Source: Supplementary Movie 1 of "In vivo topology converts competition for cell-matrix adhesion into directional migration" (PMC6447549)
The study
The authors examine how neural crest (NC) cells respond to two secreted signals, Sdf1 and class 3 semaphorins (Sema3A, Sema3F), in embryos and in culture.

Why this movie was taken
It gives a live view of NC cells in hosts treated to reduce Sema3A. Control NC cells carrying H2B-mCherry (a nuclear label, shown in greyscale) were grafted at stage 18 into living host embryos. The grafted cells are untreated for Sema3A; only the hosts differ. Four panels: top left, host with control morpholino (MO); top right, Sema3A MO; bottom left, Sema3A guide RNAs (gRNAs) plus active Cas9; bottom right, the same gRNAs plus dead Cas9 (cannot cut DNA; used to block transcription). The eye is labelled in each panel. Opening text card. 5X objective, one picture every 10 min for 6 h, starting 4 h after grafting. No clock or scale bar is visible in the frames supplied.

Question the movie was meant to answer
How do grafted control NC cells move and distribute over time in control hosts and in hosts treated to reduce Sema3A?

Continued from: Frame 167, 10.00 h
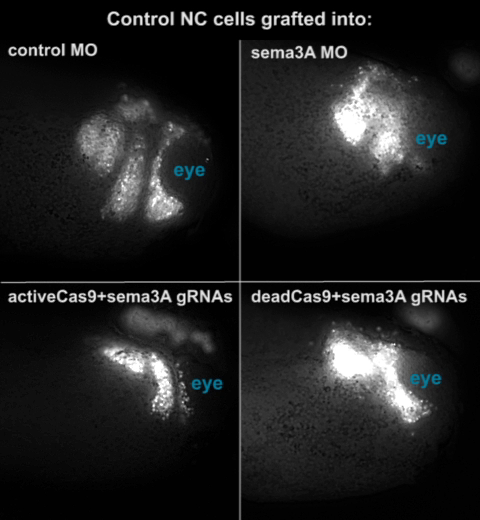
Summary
Cephalic crest leaves its dorsal origin and advances ventrally in groups, guided by attractive and inhibitory cues from surrounding tissue. The film plays a single recording three times, 39 pictures or about 6.3 h per pass, then holds the last picture from the 8.23 h label on. Labels after 5.41 h therefore replay the same cells, and label differences understate real time more than fourfold.

In the control host, H2B-mCherry crest begins with one ventral stream below a dorsal mass (4.11–4.22 h; again at 7.22 h). Crest-free gaps then open (4.83 h; 6.13 h). The probable hyoid stream lengthens beside a mandibular stream that barely descends but spreads beneath the eye, leaving three separate populations (5.12–5.41 h; 10.00 h).

In Sema3A-reduced hosts, crest starts as dorsal patches or bands, then moves. During the recording its fronts gain four to five times the ground of the control's mandibular tip and at least about two-thirds that of its hyoid stream, but they start farther back. Two lobes and a faint tip form in the MO host, a prong between a loose file and a dorsal band in the active Cas9 host, and one prong joined to a dense cluster in the dead Cas9 host.

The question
The movie answers this partly. In the control host, crest advances as separate streams around the eye; in all three Sema3A-reduced hosts, the same untreated crest moves but ends less far ventrally and separates less completely. Frames at 5.41 and 10.00 h show this best, with 7.22 h giving the early arrangement. Much of the lag was already present when recording began, so it fits a late start better than uniformly slow movement. Most cells stay grouped, without widespread invasion of crest-free territory, although the dead Cas9 cluster and prong stay bridged and the MO lobes joined. In other work, Sema3A loss only partly abolishes Xenopus crest streams and semaphorins confine crest at their borders (PMC8714065), so weak separation could reflect delay or lost fencing. Agreement among three methods suggests that host Sema3A supports crest advance rather than only fencing it. One embryo per condition, unequal starting positions, tissue shed beside the treated grafts, saturated signal in the MO and dead Cas9 hosts and the absence of a rescue limit this conclusion. The movie neither measures Sema3A or Sdf1 nor shows whether crest later catches up.

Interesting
First, rear crest behaves differently among the Sema3A-reduced hosts. The MO host's dense rear cluster advances at least as far as its leading lobe through the middle and late recording, beneath skin that does not move with it (7.87 h), whereas the dead Cas9 cluster advances little beyond the shift of the skin above it. Sema3A may be reduced to different degrees, or the grafts may have healed differently. Confidence is moderate; brightness cannot count cells. Tracking nuclei from stage-matched grafts, with longer imaging, would test it.

Second, control hyoid crest condenses as its flanking gaps open, while the mandibular front slows and spreads (6.13, 5.12, 10.00 h). Streams may form by gathering and local repulsion, and arch tissue may cause slowing. The order is fairly clear, the cause uncertain. Tracking cells while blocking Eph–ephrin signalling or placode contact would help.

Third, active Cas9 crest forms a sparse file beside the eye, a denser prong that catches up with it and a band behind (6.75–6.82, 10.00 h), the control's order in miniature. Stream order may survive while cohesion or recruitment changes, perhaps through mosaic editing. Confidence is low, because few labelled cells could explain the file. Stream markers, a membrane label and genotyping of host tissue would distinguish these.

